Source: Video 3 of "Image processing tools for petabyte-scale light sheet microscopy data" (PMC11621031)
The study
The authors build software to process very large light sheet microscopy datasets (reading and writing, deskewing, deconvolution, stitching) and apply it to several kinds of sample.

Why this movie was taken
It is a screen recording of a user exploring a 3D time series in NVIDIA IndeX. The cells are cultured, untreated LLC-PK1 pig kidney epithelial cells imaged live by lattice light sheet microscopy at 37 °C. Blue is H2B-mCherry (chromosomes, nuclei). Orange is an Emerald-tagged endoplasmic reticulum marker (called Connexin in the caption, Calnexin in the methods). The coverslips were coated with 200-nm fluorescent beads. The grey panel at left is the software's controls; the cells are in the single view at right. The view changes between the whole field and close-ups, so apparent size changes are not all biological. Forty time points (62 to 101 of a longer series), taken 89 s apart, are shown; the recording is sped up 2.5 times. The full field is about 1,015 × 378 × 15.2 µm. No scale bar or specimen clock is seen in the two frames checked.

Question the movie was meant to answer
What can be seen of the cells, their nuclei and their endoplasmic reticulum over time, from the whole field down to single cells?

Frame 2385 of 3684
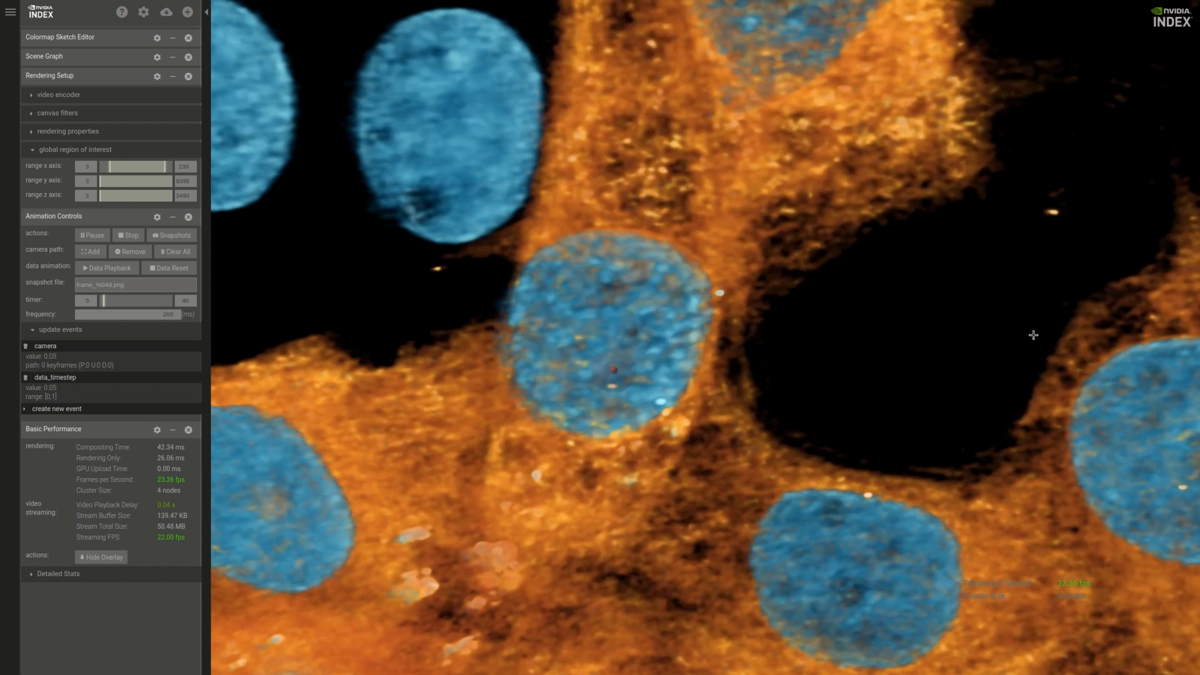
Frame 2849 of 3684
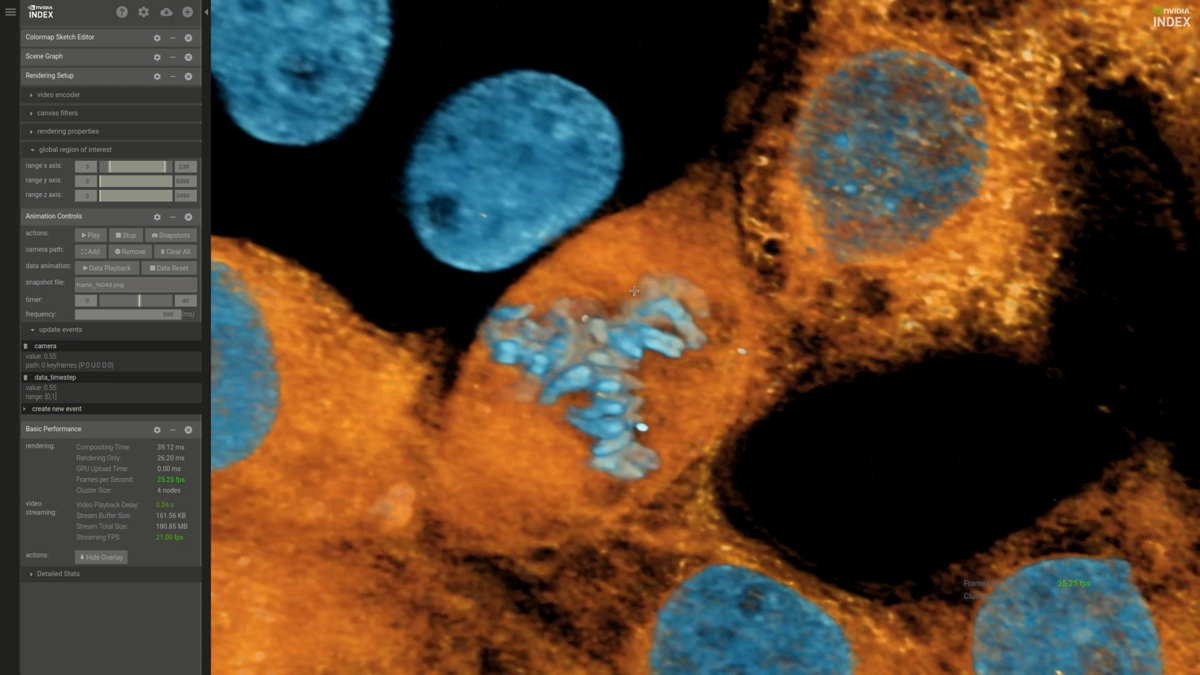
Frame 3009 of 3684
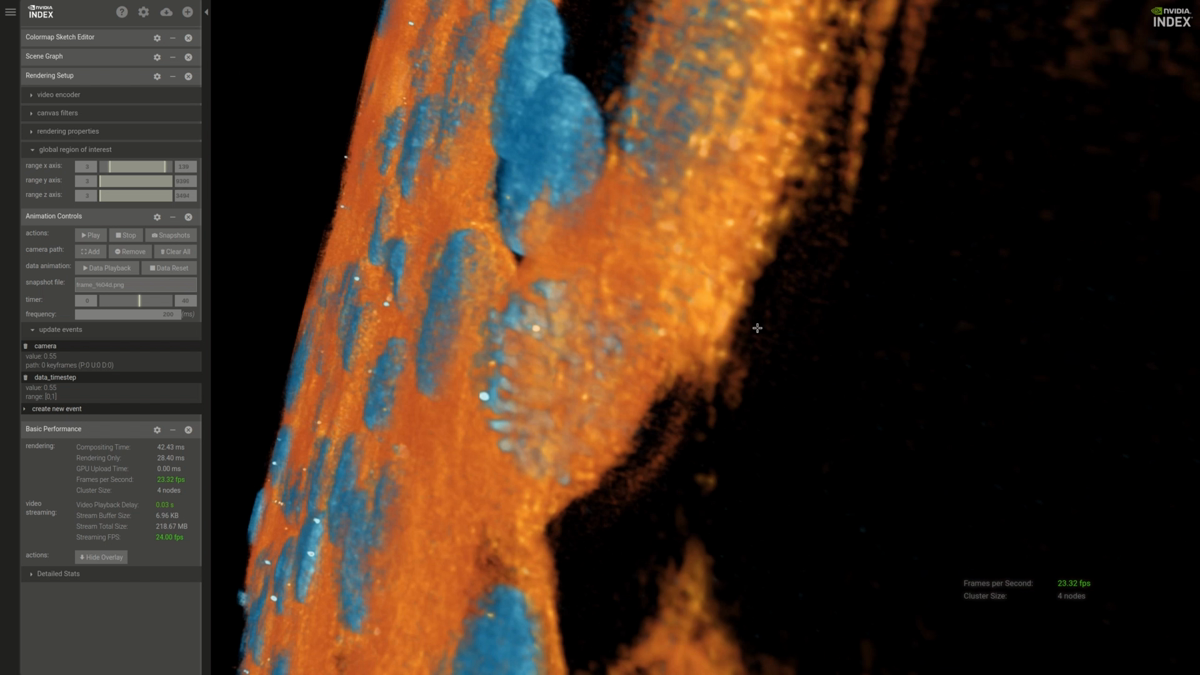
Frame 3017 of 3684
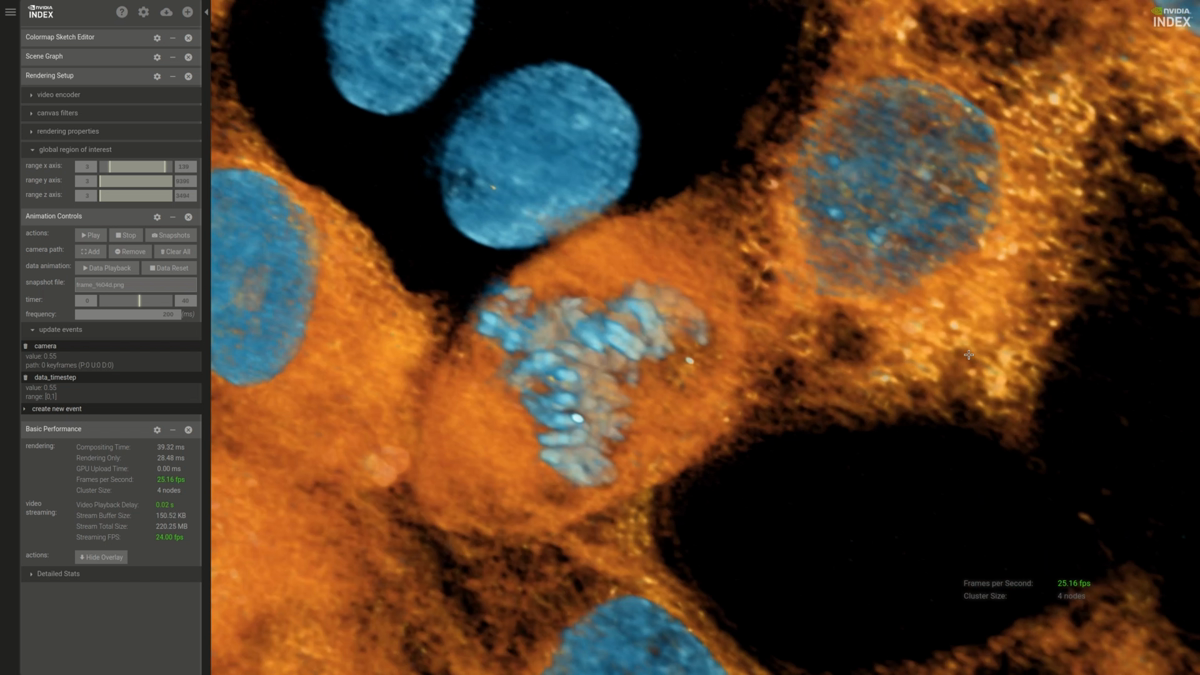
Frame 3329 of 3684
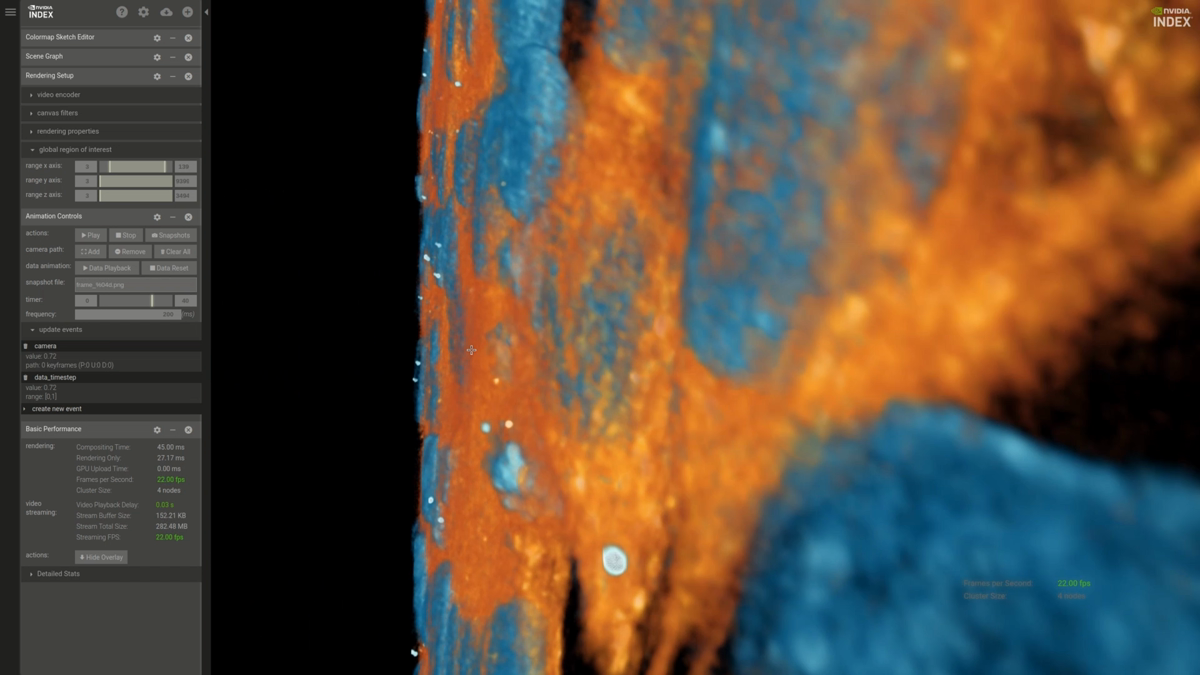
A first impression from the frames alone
Untreated cell divides three ways, from one prophase nucleus to three daughter nuclei. A single oval nucleus condenses and forms a Y-shaped chromosome plate. It separates into three sets with inward-trailing arms, and three furrowed bodies with small lumpy nuclei follow. Replays and several viewpoints agree, which excludes a tilted bipolar plate or an intruding neighbour nucleus. Tripolar mitosis is known, but a complete 3D record with ER in an undrugged epithelial sheet is valuable. Three poles, and extra centrosomes or a split pole as their cause, are inferred because neither is labelled.

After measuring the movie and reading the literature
One kidney cell divides into three
One untreated pig kidney cell with a single nucleus lines up its chromosomes in a Y and splits into three nuclei, an event the source paper itself reports and plots.

Four things could not be tested: how many spindle poles there were, how DNA was shared, why the division went three ways, and whether light or beads provoked it. What follows concerns one cell, with no replicate imaging experiment.

That cell, in a narrow strand of the sheet, does divide three ways. It enters mitosis with one visible nucleus, its chromosomes line up in a Y, three sets part with their arms trailing inward, the cytoplasm is furrowed between them, and three small nuclei re-form. The software's time read-out rises with those stages, from 0.13 in prophase to 0.55 at the Y plate and 0.95 with three nuclei, so this is not a splice or reversed replay. Turning the volume keeps three arms and three sets, which excludes an ordinary plate seen at an angle. Four other divisions seen close up are bipolar, but the views were chosen by the user, so 1 of 5 is not a rate.

Supplementary Video 2 renders the same specimen with a clock: one nucleus until prophase at about 1:49, Y plate about 1:58 to 2:15, three-way anaphase at 2:19, furrowing at 2:23. Adjacent nuclei stay separately visible, so no neighbour was counted as a daughter.

Three poles are a sound inference from shape, but the cause is open. The mother nucleus measured about 1.4 times the field median in Video 2, which reverses my first, poorer measurement in the main movie. A neighbour that later divided normally was just as large, so size does not show a polyploid mother. DNA shares could not be read, because overlying ER signal changes how much blue is rendered.

The source paper already reports this. Its text names the division of a cell into three daughter cells and cites this movie; Figure 5h plots the same cell from 88 to 177 minutes in two planes; the response to reviewers calls it an unexpected three-way division. The first reader rediscovered the movie's own highlighted event. It is also a known kind: histone-labelled tripolar mitoses were filmed in HEK293, and undrugged ones occur at about 1-2% in MCF10A.

Later in Video 2 two of the three nuclei meet and stay in contact. Whether they share a cell is unknown: the ER signal shows no boundary even towards the third nucleus. Re-fusion after such divisions is already described. The observation is real, its reading is sound, and its novelty is essentially nil.

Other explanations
Tilted or bent bipolar plate: excluded; rotated views keep three arms and three sets follow. Under 1%.
Neighbour's nucleus mistaken for a daughter: excluded; the marker-poor neighbour and the adjacent cell stay separately visible and all three sets come from one plate. Under 1%.
Two mother nuclei entering together: about 2%. One nucleus is seen in Video 2 and one oval outline in the Fig. 5h xz slice. Failed division a cycle earlier, with one merged larger nucleus, is not excluded; the 1.4-fold size fits it but also fits an ordinary cell before division.
Replay, splice or rendering artefact: excluded; data_timestep advances with stage and a second rendering agrees.
Light or bead damage as the trigger: cannot be tested.

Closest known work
Nearest: PMC11621031 (source paper, opened, figure viewed) reports and plots this same cell. Nothing in the finding is left as new.
PMC2289843 (opened, passages): H2B-GFP time-lapse of tripolar and tetrapolar mitoses in HEK293 (about 1% multipolar), uneven DNA shares, prolonged metaphase. Same kind; differs in cell type, DNA measurement and lack of an ER marker.
PMC13325660 (opened, passages): undrugged tripolar mitosis in MCF10A epithelial cells at about 1-2%, with high daughter survival and cytokinesis failure during or after. Same kind; differs in species, scale and sequencing.
PMC3382600 (opened, passages): three-daughter divisions of HeLa, under 1% unconfined, about half under strong confinement, some daughters re-fusing. Differs in confinement.
PMC4891019 and PMC6721694 (abstracts only): multipolar mitoses after asbestos or heat.

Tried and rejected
Against my first reading: the earlier statement that the mother nucleus was not enlarged is withdrawn; Video 2 gives about 1.4 times the median. An ordinary dividing neighbour matches it, so no polyploidy claim is made either way.
DNA shares from the rendering: rejected, ranking unstable.
ER boundary test for daughter fusion: uninformative.
Longer mitosis than bipolar: the neighbour went from prophase at 1:19 to separated sets by 1:32-1:36, and this cell from prophase at 1:49 to anaphase at 2:19. One cell of each kind, coarsely sampled, so not claimed.
Rate of three-way division in the whole field: not counted.
First segmentation script failed on a missing module and was rerun. Literature searches: checks.

